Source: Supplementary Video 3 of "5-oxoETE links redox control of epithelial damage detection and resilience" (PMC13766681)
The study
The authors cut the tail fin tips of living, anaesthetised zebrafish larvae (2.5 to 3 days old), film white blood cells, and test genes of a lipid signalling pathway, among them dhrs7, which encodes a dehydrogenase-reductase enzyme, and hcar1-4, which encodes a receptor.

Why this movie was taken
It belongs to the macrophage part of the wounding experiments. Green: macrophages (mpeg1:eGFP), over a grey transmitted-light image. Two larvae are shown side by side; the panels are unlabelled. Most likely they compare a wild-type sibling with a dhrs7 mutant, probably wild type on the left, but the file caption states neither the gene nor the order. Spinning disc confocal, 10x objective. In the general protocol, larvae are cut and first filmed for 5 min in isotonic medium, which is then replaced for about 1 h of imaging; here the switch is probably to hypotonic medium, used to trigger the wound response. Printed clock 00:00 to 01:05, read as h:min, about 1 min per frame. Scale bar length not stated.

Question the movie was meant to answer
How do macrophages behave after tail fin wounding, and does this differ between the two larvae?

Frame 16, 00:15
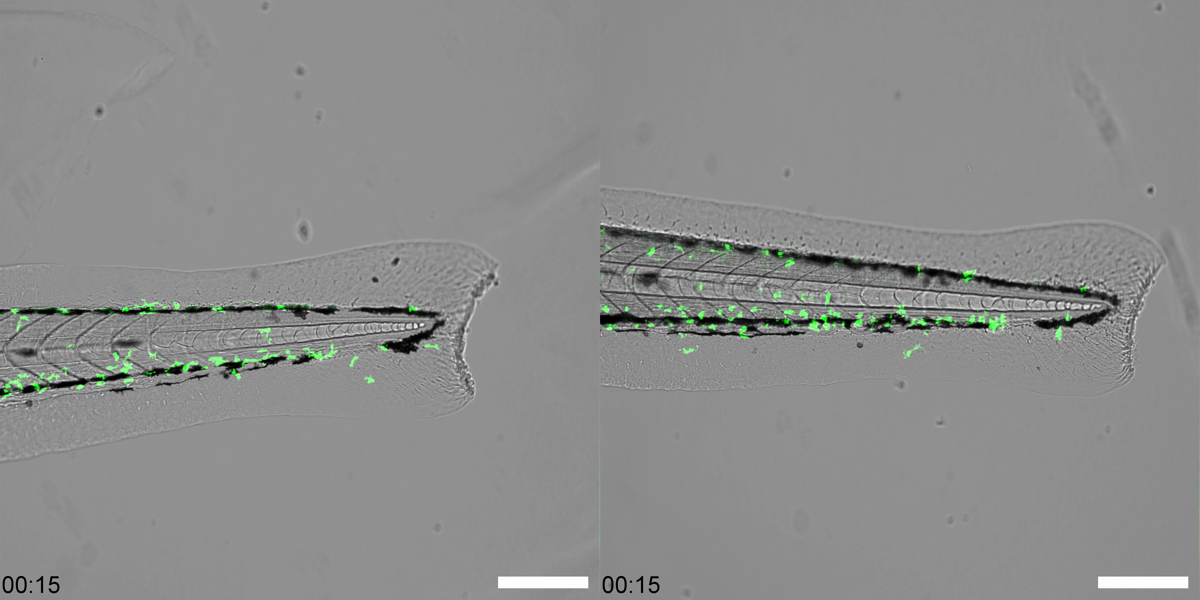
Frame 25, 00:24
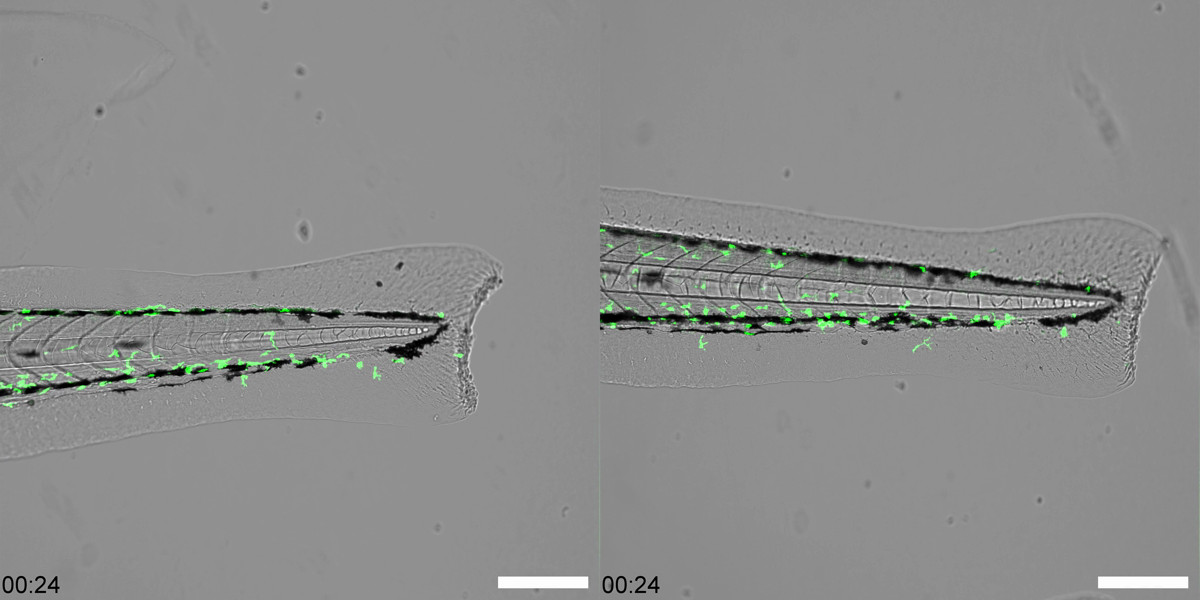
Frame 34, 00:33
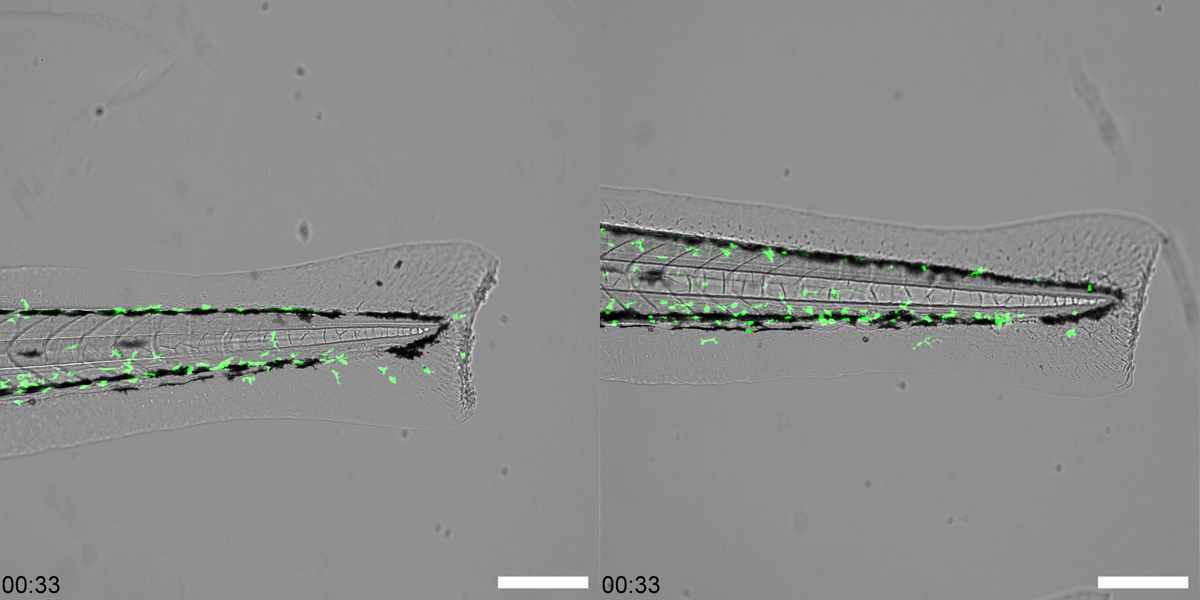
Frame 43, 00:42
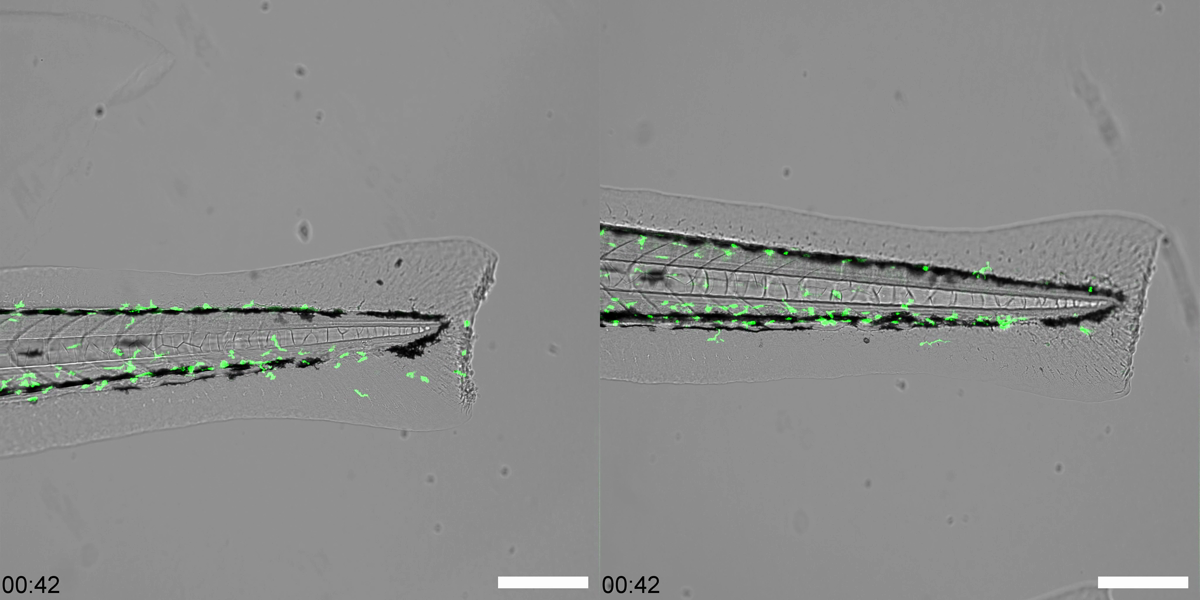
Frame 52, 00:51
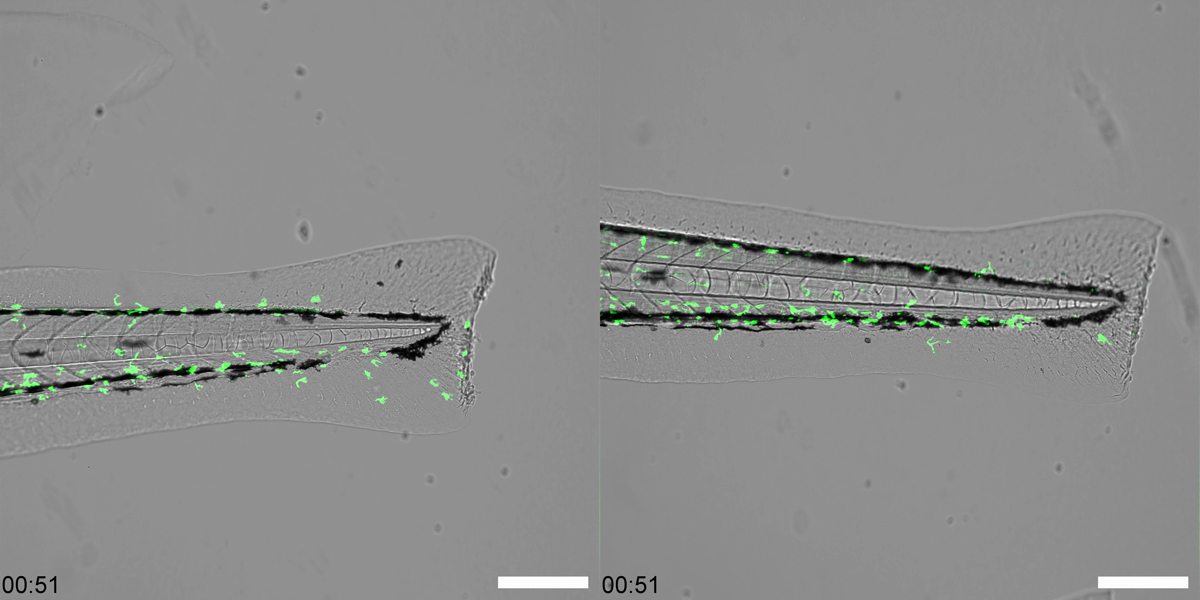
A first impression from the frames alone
Macrophages switch to crawling in order of distance from the cut, like a slow activation front. Seen: the cell nearest the cut starts at about 00:13. The cell at the forward edge of the pigment follows after about 00:18, and the two ventral fin cells crawl between 00:24 and 00:33. A more forward cell moves by 00:42, and cells leave the rear vessels from about 00:45. Known: a diffusing or relayed attractant would give such an ordering. Inference: start time against distance could separate simple diffusion (time rising with distance squared) from a relay (roughly linear). Few cells, exit barriers at the vessels and individual variability could also produce the order.

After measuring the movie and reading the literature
In one larva, nearest macrophages start first
In one cut zebrafish tail, macrophages near the cut began crawling about half an hour before distant ones, and neutrophils in three other larvae tended to do the same, but the only other macrophage movie did not show it and nothing here identifies the signal.

What is missing comes first: there is no uncut larva, no image of an attractant, and no blocking experiment, and the one other macrophage larva with enough scored cells does not show the pattern. What follows holds for one larva, with support from neutrophils.

In the left larva, macrophages near the cut begin to crawl before those farther away. After the bath switch at frames 5-6 they mostly ride with the tissue. Then they start at about frames 11-20 within 80 px of the cut, frame 25 at 90-105 px, frames 39-42 at 138-168 px, and frames 32-57 beyond. For 15 of 16 scored cells, those within 360 px, rank correlation of start with distance is 0.92, and no single cell drives it. That limit was chosen afterwards; with the sixteenth cell it falls to 0.66. That cell lies in a crowded group where I could see no clear crawler, but I cannot dismiss it. A kymograph without tracking shows the same staircase.

The earliest time is soft. The fin tip stretches by about 10 px, and against the nearby pigment the nearest cell truly runs only after frame 21.

Elsewhere the picture is mixed. Video 1 neutrophils are ordered in the wild type (0.85, n=9) and the labelled dhrs7 mutant (0.93, n=7; 0.29 if one far early cell is kept). Video 2 left is moderate (0.67-0.80) after local correction. Video 4 left contradicts: more forward ventral macrophages enter the fin at frames 30-38, before cells under the notochord tip leave around frame 48. Video 2 right, where cells hardly move, shows that registration does not invent the order.

The likeliest account is a wound attractant whose effective range grows over half an hour, but local anatomy and vessel exit are serious rivals, given Video 4. Curve shape does not separate diffusion from relay. The front, roughly 8 um/min on an inferred scale, is far slower than the 50 um/s osmotic signal reported to reach macrophages.

The source passages read give counts at the wound and no start times; its figures could not be opened. The behaviour itself is known from fly hemocytes, which respond later the farther they are. What remains new is a zebrafish example, not a mechanism.

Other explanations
1. Exit barriers and local anatomy: about 30%. For: far cells sit in vessels; in Video 4 starting order follows tissue position rather than distance. Against: near cells already outside vessels are ordered in the main left larva. Could add to any other cause.
2. Relay from activated leukocytes: about 7%. Linear fits beat distance-squared over the whole range (bootstrap 1.00), but only 0.87 within 175 px and 0.41 for d>=130. Not decisive.
3. Self-generated gradient by attractant-consuming cells: about 5%. Would also release front cells first. Untested.
4. Chance, selection of trackable cells, or the distance limit chosen afterwards: about 6%. The order survives leave-one-out (0.90-0.95) and three speed limits, and rho stays 0.66 with every scored cell, but it is one fish.
5. Drift, stretch or focus artefact: about 2%. Stretch is real and biases the earliest onset; order survives local correction, and Video 2 right stays still under the same tracking.

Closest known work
Nearest: PMC4985561 (Weavers 2016, passages opened). In fly embryos, hemocytes farther from a wound respond at successively later times, a 'wave' modelled as an attractant diffusing at about 200 um2/min and released for about 30 min. Same: the phenomenon and the preferred reading. Left as new: only a zebrafish case, macrophages going from near rest to crawling after an osmotic trigger, in one larva.
PMC7604347 (passages opened): zebrafish neutrophils and macrophages come first from local, then distal sites, over hours; arrival, not onset.
PMC7917198 (passages opened): tail-cut macrophages split at 200 um and tracked 1-3 h; no onset front in those passages.
PMC12916771 (passages opened): osmotic signal of about 50 um/s reaches perivascular macrophages, far faster than this front.
PMC13061319 (passages opened): cultured macrophages form front waves by consuming C5a.
PMC13206805 (passages opened): macrophage calcium transients rise sharply about 50 um from the wound.
PMC7781602 (abstract opening only): theory of diffusive relays.

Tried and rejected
Phase correlation left drift and stretch. First tracker pass without a quiet-history rule: main left rho 0.57 (n=22), Video 1 mutant 0.32 (n=9), Video 2 left 0.19 (n=15), Video 4 left 0.39 (n=12). A plateau beyond 180 px seemed present with coarse correction (rho 0.59, p 0.13), but local correction gives 0.85 (n=7) in the main larva, 0.89 (n=6) in Video 1 mutant and 0.05 (n=5) in Video 1 wild type, so I no longer claim a plateau. Diffusion versus relay fits: undecided. The literature search did not return the long-range lipid peroxidation paper, so it was not read.

